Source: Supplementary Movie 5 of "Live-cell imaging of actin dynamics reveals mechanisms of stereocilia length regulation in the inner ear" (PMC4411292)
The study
The authors film hair cells in cultured utricles from postnatal day 2–5 C57Bl6/J mice to follow actin in stereocilia, the actin-based projections of the hair bundle. Cells are transfected by gene gun (1 µm plasmid-coated gold particles) to express EGFP-β-actin.

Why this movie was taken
Every transfected cell was filmed and sorted into classes; this montage holds cells from one class. Grey level shows EGFP-β-actin (wild-type actin, CMV promoter). There are 12 boxes (4 rows, 3 columns), each one region of interest, as maximum projections of spinning-disc stacks (138 planes, 0.4 µm apart). Stereocilia face the objective. Stacks were taken hourly for 62–92 h, beginning about 24 h after transfection; no clock is printed, so the time of each frame is not certain. Contrast was normalised separately in every frame, so brightness cannot be compared between frames or boxes, and dim boxes look noisy. No scale bar; boxes share one magnification.

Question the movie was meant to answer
How do the shape of each cell and its projections, and the distribution of labelled actin, look and change over the recording?

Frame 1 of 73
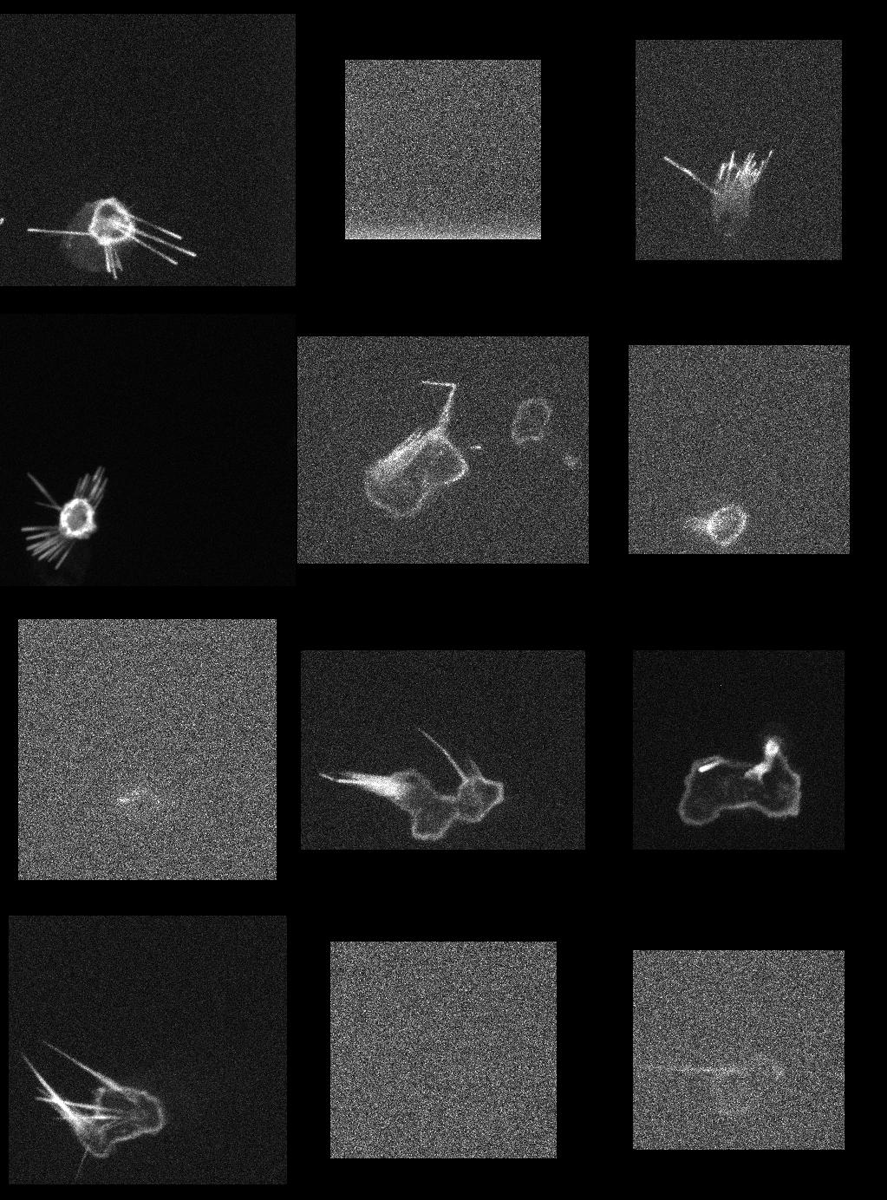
Utricular hair cells turn head motion into electrical signals with a bundle of stereocilia, projections packed with parallel actin filaments whose growing ends face the tips. In a healthy bundle, extracellular links hold them in a staircase; their rootlets anchor in the actin-rich cuticular plate, and an actin belt lines the cell's apical junctions. EGFP-β-actin joins the cell's own actin pool, so label shows where filaments have taken up new subunits since transfection about a day earlier. Hourly stacks over several days will test whether this architecture is held steady, renewed or remodelled.

The cells already differ widely. Several show a labelled apical outline, probably the junctional belt and cortex. Two in the first column have small, rounded apices with separate projections fanning in several directions. Fanning alone is weak evidence of damage, because the study's steady-state cells also fan in such projections. Others have broad, lobed outlines, perhaps irregular apices or adjoining labelled cells, with long, thin projections, one sharply bent. One concentrates actin in a short rod and a knob, possibly an abnormal aggregate. Label runs far along many projections, whereas undamaged stereocilia renew actin mostly at their tips (PMC10259482), though one frame cannot separate new growth from exchange. Two boxes show no recognisable cell, perhaps because expression is still too low; absence of signal does not mean absence of stereocilia.

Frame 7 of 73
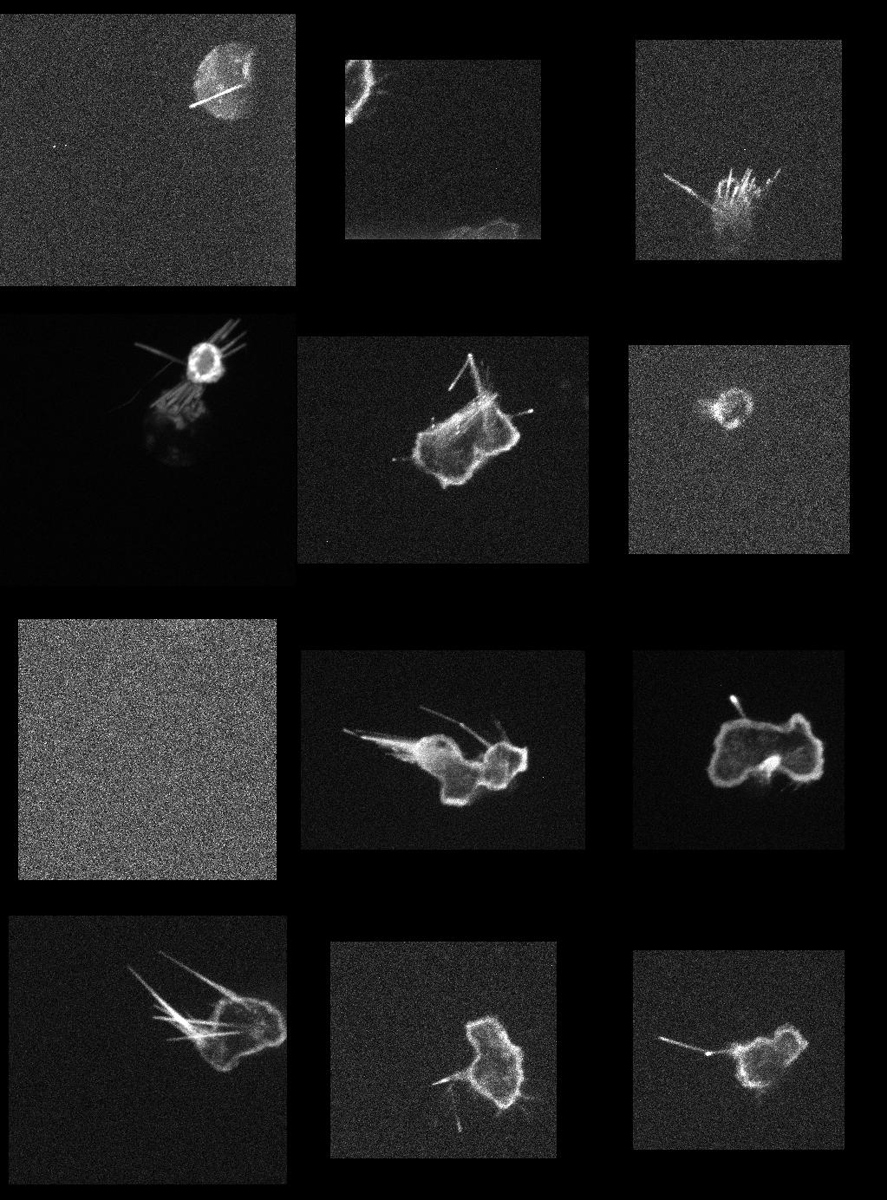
Labelled actin rises in several cells together, as expected early after transfection, while some cells remodel over hours. In the bottom-middle box, a cell with no detectable signal at first emerges as a continuous lobed cortex, supporting low early expression. It then shows thin projections, some brightest at their ends, consistent with subunit addition at distal barbed ends, although delayed labelling of existing projections is possible. Similar short, bright-tipped spikes appear around the bent-projection cell.

In that cell, the long projection's distal segment folds down toward its shaft without detaching, so its actin core is probably damaged at the kink. A small labelled neighbour beside it probably dies: its outline breaks into rounded blebs within one interval and is almost gone by the next. In the rod-and-knob cell, the rod shrinks to a spot at the border and re-emerges pointing outward, so it has probably pivoted through upright, while a dense actin mass crosses to the opposite margin and the knob fades. The splayed cell in the second row loses its lower fan's clear arrangement as projections crowd over a faint rounded body, suggesting bundle collapse or cell tilting. The top-left cell's missing projections do not establish loss, because it is drifting out of its field.

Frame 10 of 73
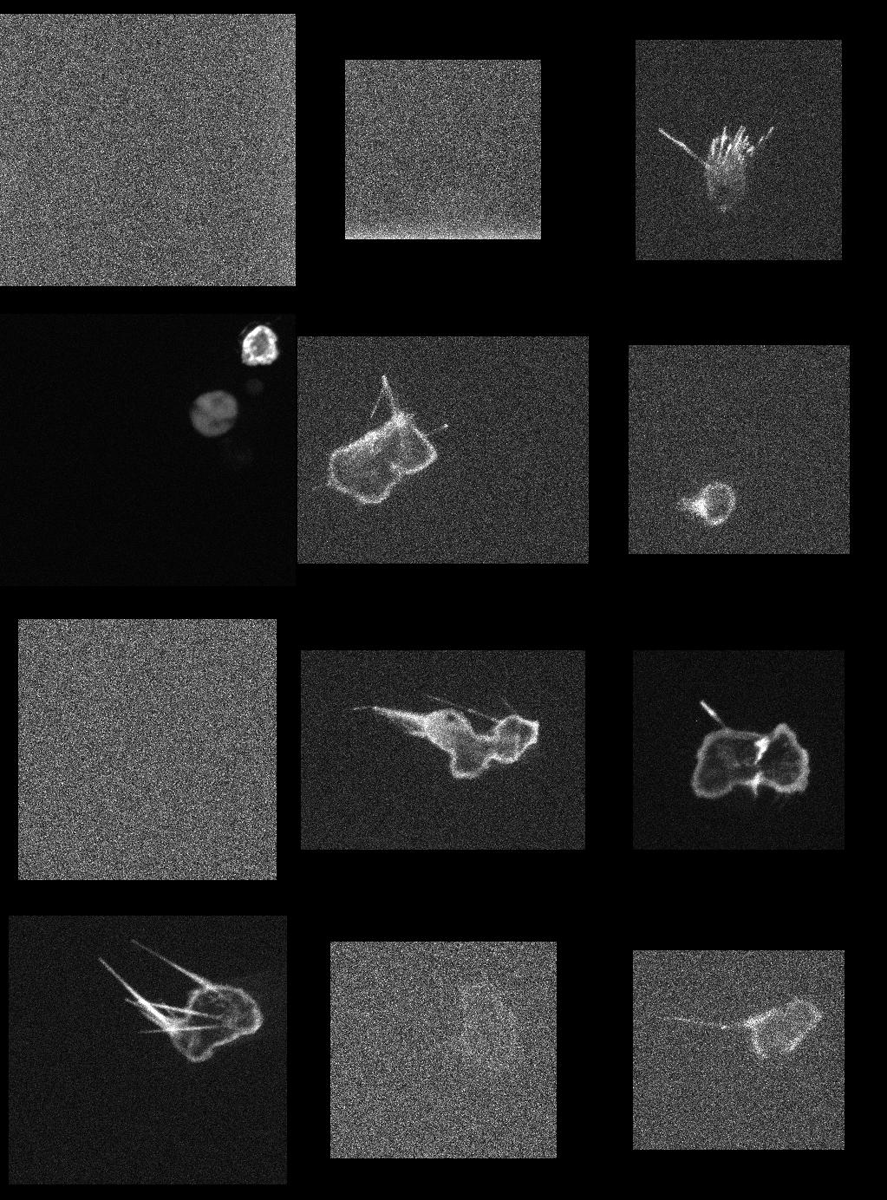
The splayed cell in the second row has probably died or ruptured. Its projections were still recognisable, though crowded, two frames ago, then vanished within about one interval. The actin ring stayed bright, so simple dimming does not explain their loss. At the same time the faint rounded body beneath is replaced by a compact one, filled with label broken by dark patches and flanked by small faint bodies that look like blebs. It is probably the collapsed soma or its nucleus, taking up actin after the cell's organisation failed. This favours bundle collapse over the tilting I raised earlier, although detached projections could also have washed away.

The rod-and-knob cell reorganises its dense actin just as abruptly: the mass at its lower margin dwindles while another appears at the opposite notch and reaches inward between the two lobes, suggesting local contraction or transfer of an actin body, with the rod retained. The kinked projection stays attached, and the long, splayed projections in the bottom-left cell persist, so loss is not general. Six cells dim together in the last interval, yet their outlines stay intact, so a change in illumination or exposure is likelier than actin loss.

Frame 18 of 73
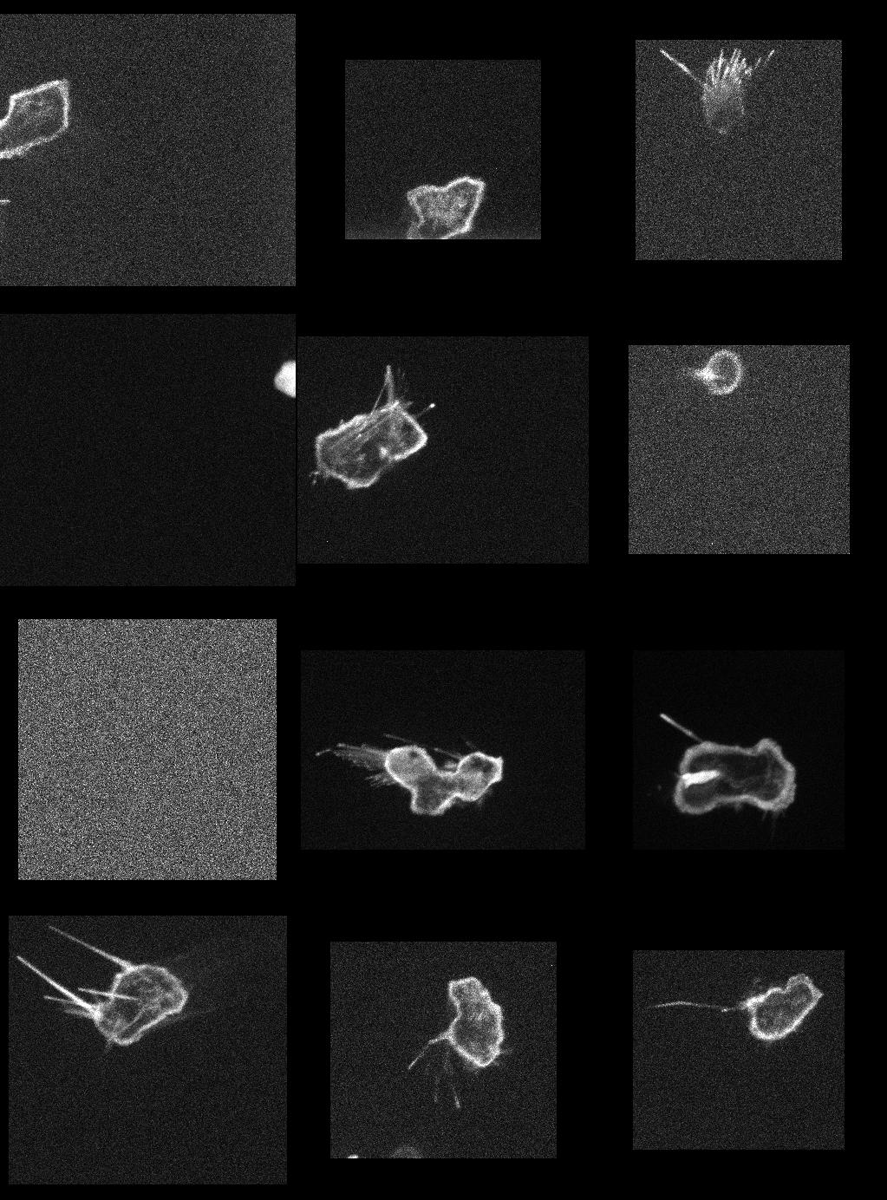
The rod-and-knob cell shows that its dense actin is a mobile body, not just a tightened border. Within about one frame it leaves the upper notch and lies free inside one lobe, then moves to the far end over the next few, bending as it goes. Meanwhile the lower bright spot disappears and the waist opens, so the contraction I suggested, if real, was transient. The body could be an actin aggregate moved by cortical flow, or a collapsed projection lying across the apex. The cell's outer rod looks half as long again, but its label thins to match, so it is probably tilting into the image plane more than growing.

The lobed cell in the third row turns its tapering projection into a fan of fine strands, probably as projections lose lateral cohesion. The folded-projection cell gains thin filaments across its apex, through new growth or delayed labelling. All the cells that dimmed together brighten together, which fits rising expression but is not specific to any of them.

The top-right bundle keeps its arrangement. In the bottom-left cell the two longest projections hold, but a shorter one swings across the apex within one interval. The dead cell's actin ring fades within about two frames, while its rounded body stays labelled until it drifts out.

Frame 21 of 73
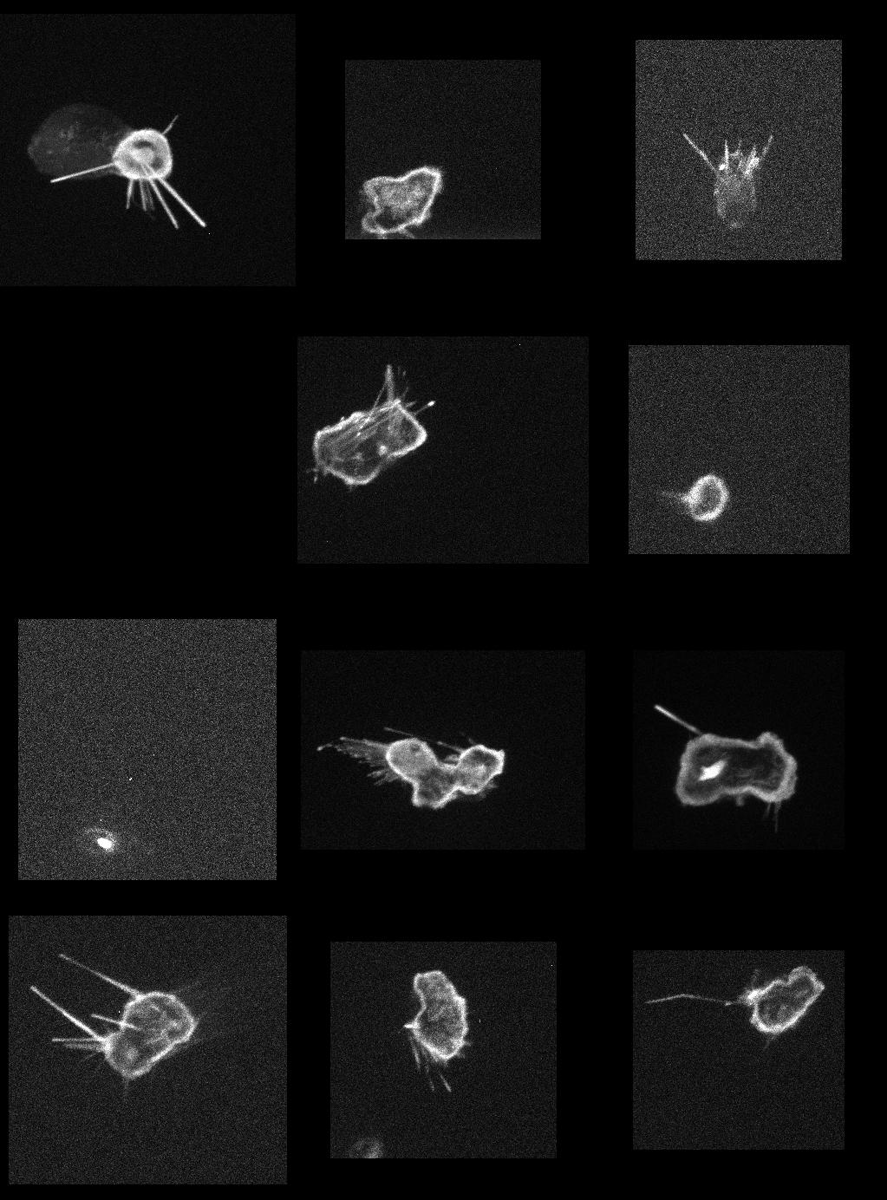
The top-left hair cell has survived with its actin intact. It returns to view in one step, as two other right-column cells shift within their fields, so drift explains its earlier absence. Its apical ring still carries stiff, separate projections with no staircase. Its faint soma, which lay largely beneath the apex before it drifted away, now bulges out beside it, perhaps because the cell has tilted or is being pushed out. A visible soma is not itself a sign of death, since the study's steady-state cells show one too. The spot-and-ring cell in the third row appears in the same step, so this too is probably re-entry, not new expression.

Remodelling continues elsewhere. The bottom-middle cell's lateral projection bends and foreshortens within about two frames while its neighbours swing into a narrower group, suggesting weak basal support rather than disassembly. The rod-and-knob cell's dense body pulls away from the border, straightens into a bar, then becomes irregular, favouring a deformable aggregate. The top-right bundle, stable until now, shows fewer distinct projections and bright knots near their bases, perhaps local collapse, though tilt could contribute. The bottom-left projections persist.

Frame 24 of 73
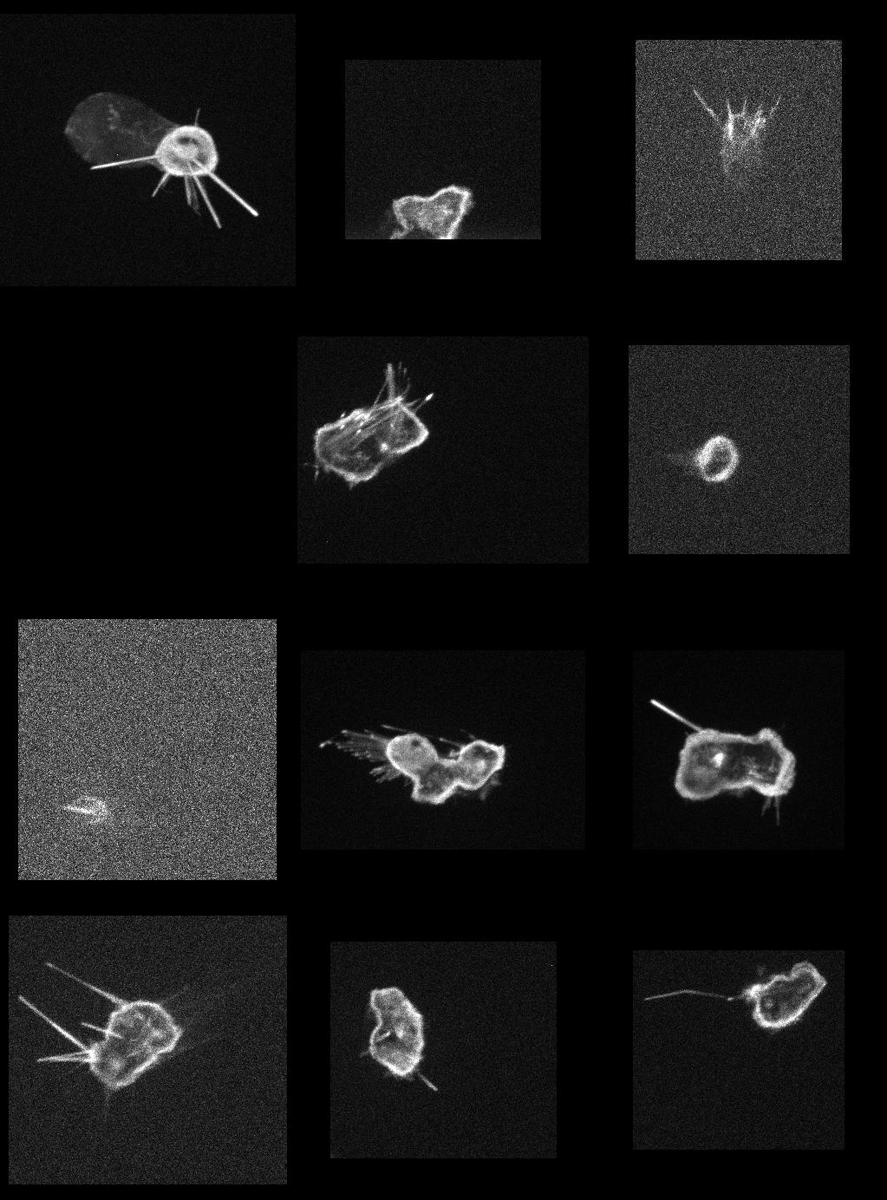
Hair-cell projections are pivoting at their bases more than disassembling. In the bottom-middle cell, the projection that had foreshortened beside the notch becomes a bright spot, as expected if it points toward the objective, and then lies as a short rod across the apex. It has probably swung from outward through upright to inward with its actin core intact. Its lower neighbours dwindle to one clear strand, perhaps also folding over the apex, although loss is possible.

The third-row spot-and-ring cell shows a related change: its compact spot draws out into a thin rod over a faint ring within about two frames. I now read the spot as a projection seen nearly end-on, its signal spreading out as it tilts.

The top-right bundle's projections separate again and its basal knots weaken, so tilt explains them better than collapse. The rod-and-knob cell's dense body shrinks to a small spot, through dispersal or turning end-on. The top-left cell keeps its projections despite its exposed soma, favouring tilt over imminent death.

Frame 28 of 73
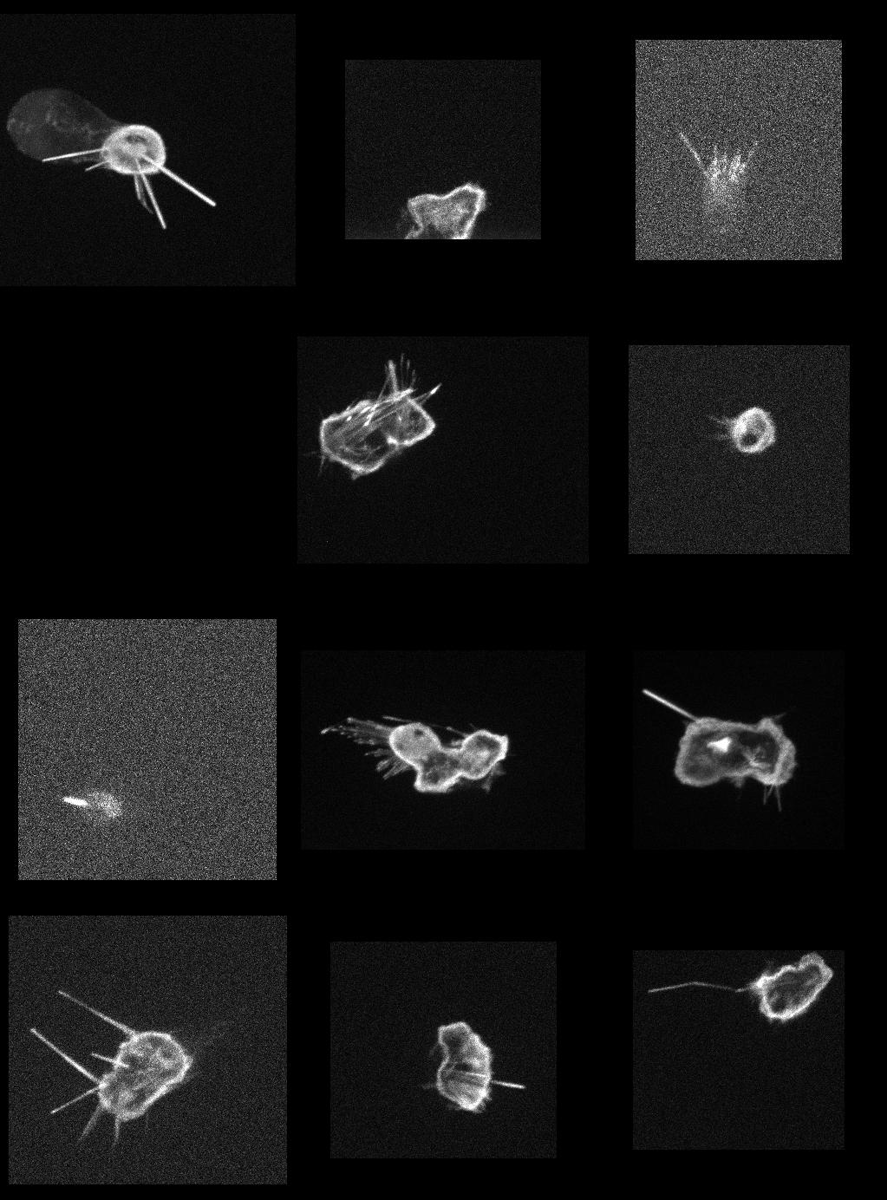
Hair-cell projections keep pivoting independently of the apex, supporting weak basal anchorage or lost links to neighbours. In the bottom-middle cell, the surviving strand swings from oblique to nearly perpendicular to the cell's long axis over about three frames, while the notched outline keeps its orientation, so whole-cell rotation does not explain it. Its shaft can now be followed inward across the apex among fainter strands, fitting my suggestion that some neighbours folded over rather than disassembled. In the bottom-left cell, which I had called stable, the lower projections open into a wider fan while the upper two hold their angles.

The third-row spot-and-ring cell's rod almost disappears, then returns shorter, thicker and brighter than its apex, probably through further tilting, although actin accumulation is possible. The rod-and-knob cell's dense body enlarges into a wedge, making permanent dispersal unlikely. The top-left cell still keeps its main projections despite its exposed soma.

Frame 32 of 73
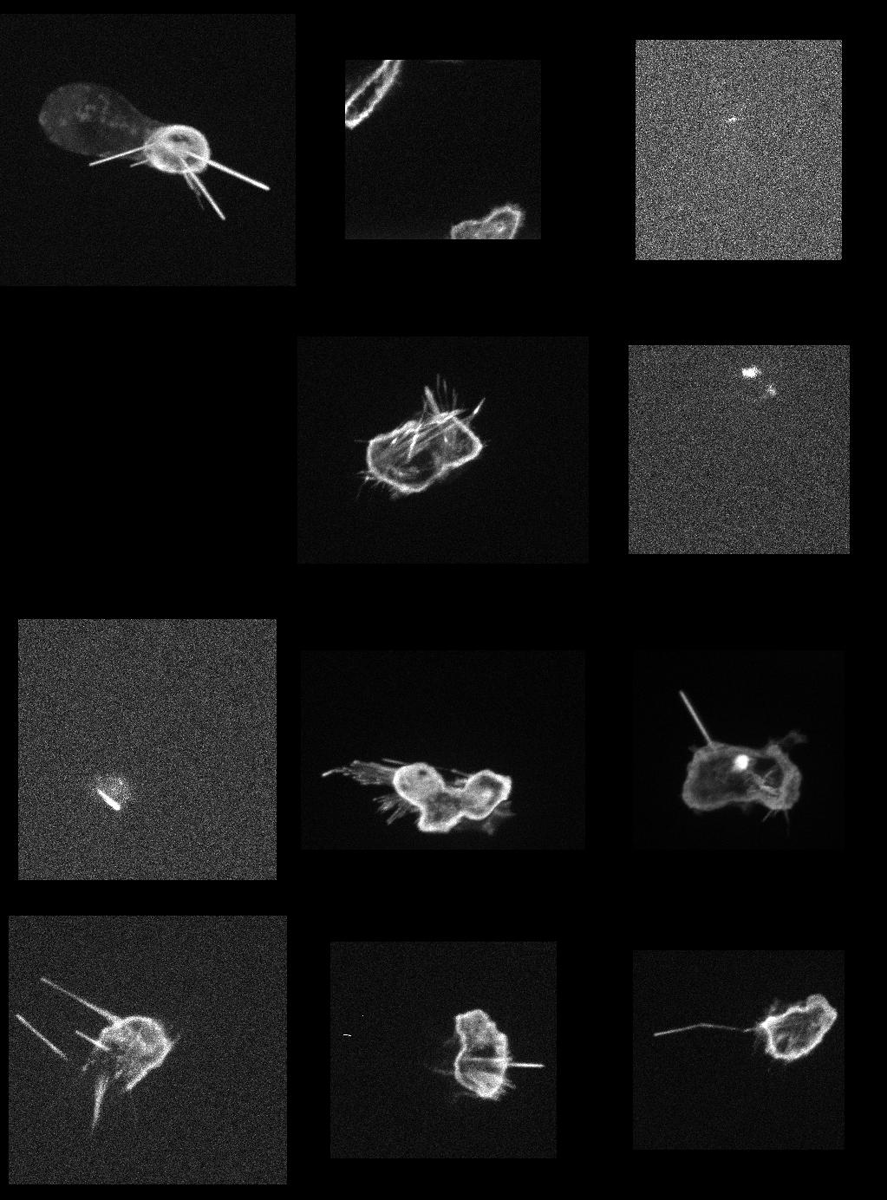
Two hair cells leave view over the same few intervals, and sinking out of the imaged depth explains this at least as well as death. In the second-row right-hand cell, the actin ring is intact until two frames ago, then thins, breaks into bright clumps and leaves two fragments, with faint projections still beside it part-way through. None of the rounded blebs that marked the splayed cell's death appears. In the top-right cell, the soma and apex fade first, a long projection and a short bright line outlast them, and then only a speck remains. That is the order expected if deeper parts leave the stack first, although collapse of either cell is possible.

The bottom-left cell changes abruptly between two frames. Its lower apical margin fades, its lower fan converges into a wedge, and a long projection is left straight but apparently separated from the apex. Because several bases vanish together on one side, they are probably hidden below the imaged depth rather than all broken.

The rod-and-knob cell's rod pivots by roughly 30° at constant length, so its core stays stiff, with little change in cell outline, as the dense body rounds up. The third-row spot cell's rod also swings across its apex. The top-left projections persist.

